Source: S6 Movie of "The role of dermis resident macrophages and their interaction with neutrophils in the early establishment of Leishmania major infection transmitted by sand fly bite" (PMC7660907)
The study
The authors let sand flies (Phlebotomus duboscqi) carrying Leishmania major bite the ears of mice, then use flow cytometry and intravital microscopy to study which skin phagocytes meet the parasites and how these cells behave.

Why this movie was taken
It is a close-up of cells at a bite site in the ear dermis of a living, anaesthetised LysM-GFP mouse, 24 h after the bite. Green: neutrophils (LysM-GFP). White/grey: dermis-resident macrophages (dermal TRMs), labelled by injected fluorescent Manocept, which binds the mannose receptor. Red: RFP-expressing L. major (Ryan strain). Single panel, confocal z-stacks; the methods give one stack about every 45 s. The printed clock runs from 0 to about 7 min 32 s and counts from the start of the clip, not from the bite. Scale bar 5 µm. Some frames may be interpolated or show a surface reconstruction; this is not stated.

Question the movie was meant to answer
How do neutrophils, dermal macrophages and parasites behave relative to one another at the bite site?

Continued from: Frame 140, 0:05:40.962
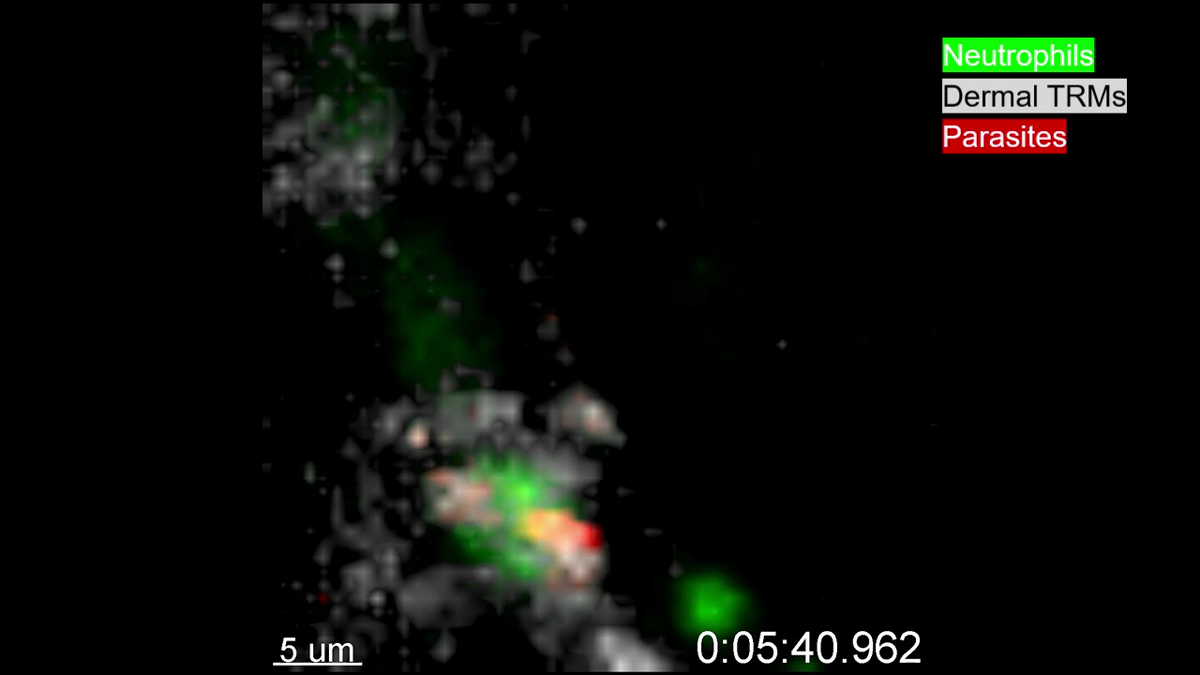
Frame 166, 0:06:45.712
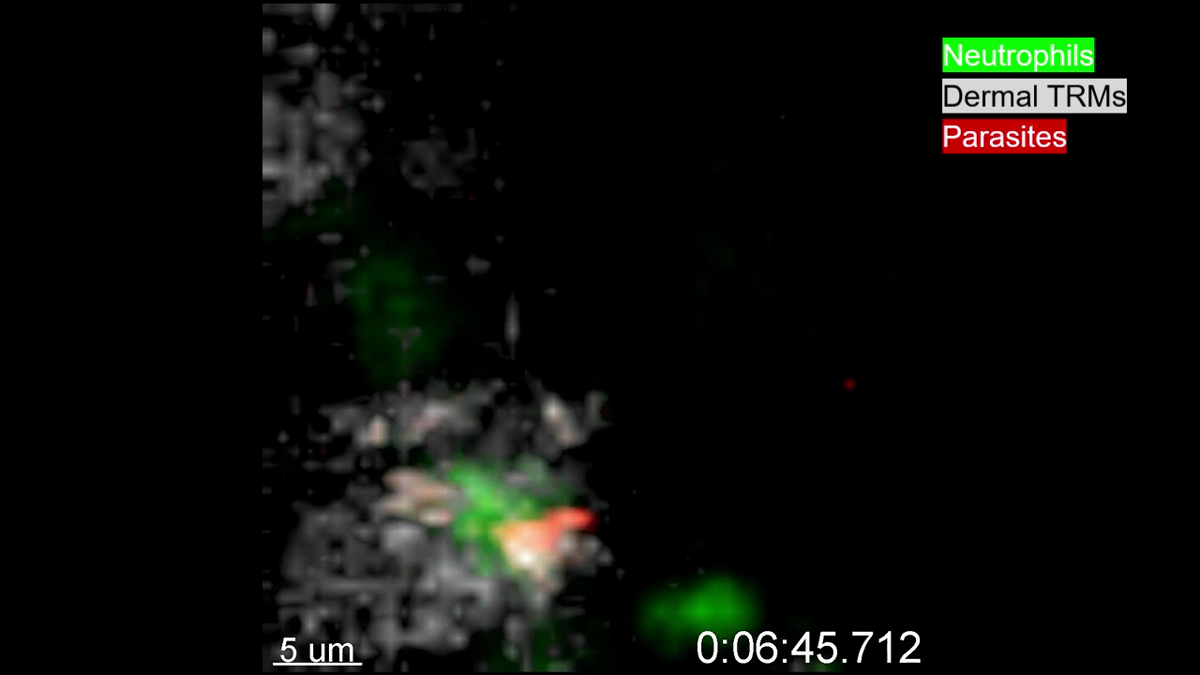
The parasite stays at the resident macrophage but its outline draws out. Its RFP lengthens from about 4 µm at 5:50–5:59 to nearly 6 µm by 6:46, with the broad inner part over Manocept and a tapered end pointing outward. Such a slender end could be a promastigote-like shape or a second parasite lying end to end. Manocept briefly covers more of the outer end around 5:59, but the amount over the parasite as a whole does not rise during this minute, so the macrophage is not visibly closing around it. Uptake remains unproven.

The LysM-GFP lobes become patchier, with Manocept between them, and the mass loses about a fifth of its signal over the last 20 s as the lower lobe shrinks. The macrophage may be folding around or dividing this material, or a neutrophil may be starting to shift away; a depth change is also possible.

The rounded neutrophil starts to stretch around 6:08, lengthening from about 4 to 7 µm, mainly toward the macrophage. This makes my earlier suggestion of a dying fragment unlikely; it was probably a paused, living cell repolarising. Another LysM-GFP patch beyond the macrophage's upper margin appears around 5:50–5:59 and then disappears, consistent with a brief neutrophil visit.

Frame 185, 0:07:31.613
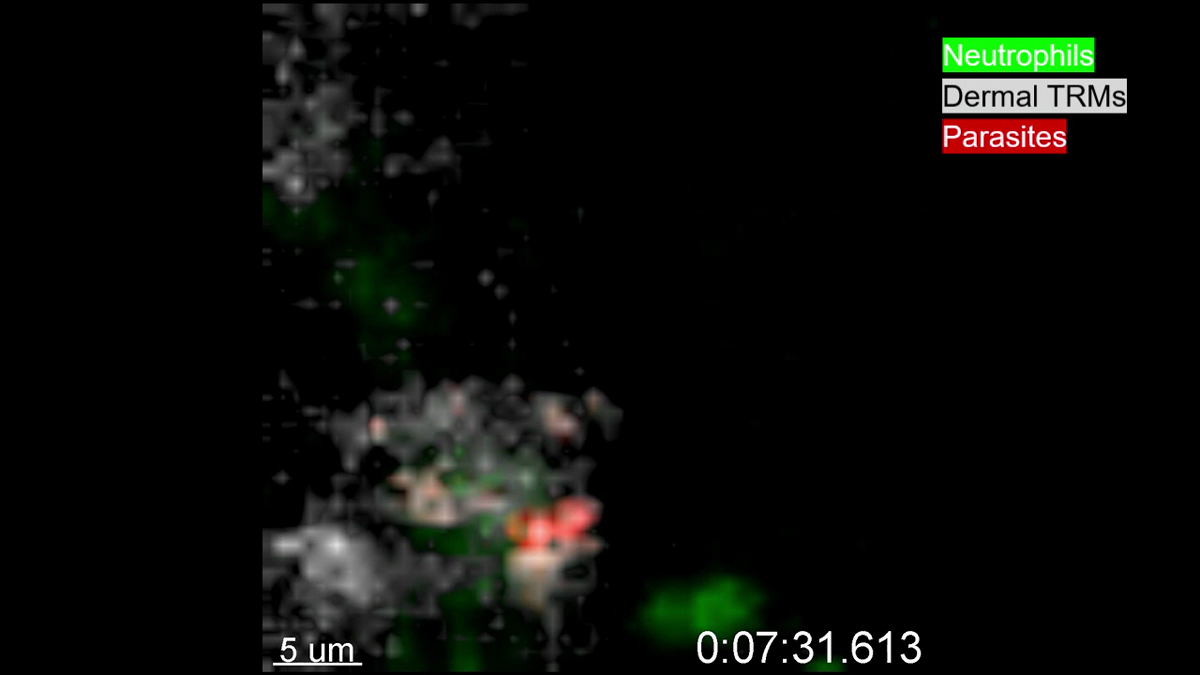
The parasite outlasts the neutrophil signal beside the resident macrophage. LysM-GFP spreads down the flank around 7:04, then falls by about half, leaving faint patches by 7:31, while the RFP body stays in place. As the mass thins, LysM-GFP streaks appear just below the macrophage at 7:13–7:22, so a live neutrophil sliding away is now the likelier reading, which weakens my earlier case for stable retention. Acid quenching of engulfed GFP remains possible, though outright digestion would normally be slower. The loss is local: the stretched neutrophil nearby keeps its brightness. A local depth change could still contribute.

The RFP body, now about 6 µm long, splits into two lobes at 7:22 and touches again by 7:31, so it is probably one bent parasite or two neighbours, not a division, which takes hours. Manocept lies mostly below it, giving no sign that the macrophage has closed around it.

The stretched neutrophil becomes two-lobed but does not crawl, so it had not resumed migration. The clip thus ends with neutrophils visiting transiently and a parasite lasting at the macrophage; transfer between them remains plausible but unproven.

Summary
Resident macrophages stay put and take up debris and microbes through receptors such as the mannose receptor, while neutrophils crawl through the tissue and visit them. At 0:00 a macrophage already carries small RFP-Manocept spots, probably autofluorescent or ligand-filled granules rather than parasites. By 0:18 neutrophil signal lies along it, overlapping a parasite-sized RFP patch. Between 0:27 and 0:45 the RFP reaches the macrophage's Manocept-rich core, and by 1:14 the bright neutrophil lobe has left while RFP remains. By 2:36 the parasite is lodged beside weak LysM-GFP material. This material brightens by about a third by 3:41, holds until about 6:27, then thins to faint traces by 7:31 as LysM-GFP appears just below the macrophage. The parasite turns and changes outline but persists within the macrophage territory. Nearby, a neutrophil rounds up by 1:41, pauses for minutes, then stretches from about 6:08 without crawling away. Slow tissue drift and changing depth affect every contact. Stacks are 9 s apart on the printed clock but about 45 s in the methods; if the methods apply here, the clip spans some 37 min.

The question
The movie answers partly. Neutrophils behave as mobile, often brief visitors, the macrophage as a stationary partner, and the parasite signal as a lasting occupant of the macrophage's territory. The frames from 0:18 to 1:14 best show RFP arriving with neutrophil signal and remaining after the bright lobe leaves. Those from 2:36 to 5:41 show parasite, neutrophil material and macrophage closely associated, and 7:31 shows the parasite outlasting most of that LysM-GFP. A companion clip, titled by the authors as transfer to dermal macrophages, shows the same order: RFP rides with a neutrophil, reaches a macrophage's bright Manocept core by about 1:50–2:09, then stays beside it with almost no LysM-GFP around it. Neither clip proves transfer, engulfment of an infected neutrophil or parasite internalisation: no membrane boundary is resolved, overlap in depth remains possible, and the brightest Manocept can hide RFP at the moment of contact. Two such contacts cannot show how common this is.

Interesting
First, LysM-GFP around the parasite halves between 7:04 and 7:31 while RFP persists and a neighbouring neutrophil stays bright. A live neutrophil probably slid away, since LysM-GFP appears just below as the mass thins. Alternatively, the macrophage may be acidifying an engulfed neutrophil, as eGFP dims below about pH 6 (PMC11024195). Confidence is low to moderate. A pH-sensitive neutrophil dye, membrane labels and electron microscopy of the same cell would separate these.

Second, the parasite stays largely apart from the intense Manocept compartment after 1:41, and Manocept over it does not build up later. It may occupy a separate vacuole or sit at the surface. Confidence is moderate for the separation, low for its cause. LAMP1 staining, with antibody labelling of external parasites before permeabilisation, would test this. The small spots carry only about a third as much RFP as Manocept, whereas the parasite inside the neutrophil shows about three times more RFP than Manocept, and similar granules in the companion clip lie away from any parasite. Bites from uninfected flies would show whether they are autofluorescence.

Third, a neutrophil rounds for over four minutes of clock time, then stretches. It may be pausing under local signals. In needle-infected ears at 12 h, 53% of infected but only 19% of uninfected neutrophils bound Annexin V (PMC3280984), so infected visitors may be the ones marked for uptake. Confidence is moderate that this one is alive, low about the cause. Annexin V imaging and LTB4- or CXCR2-blockade would help.

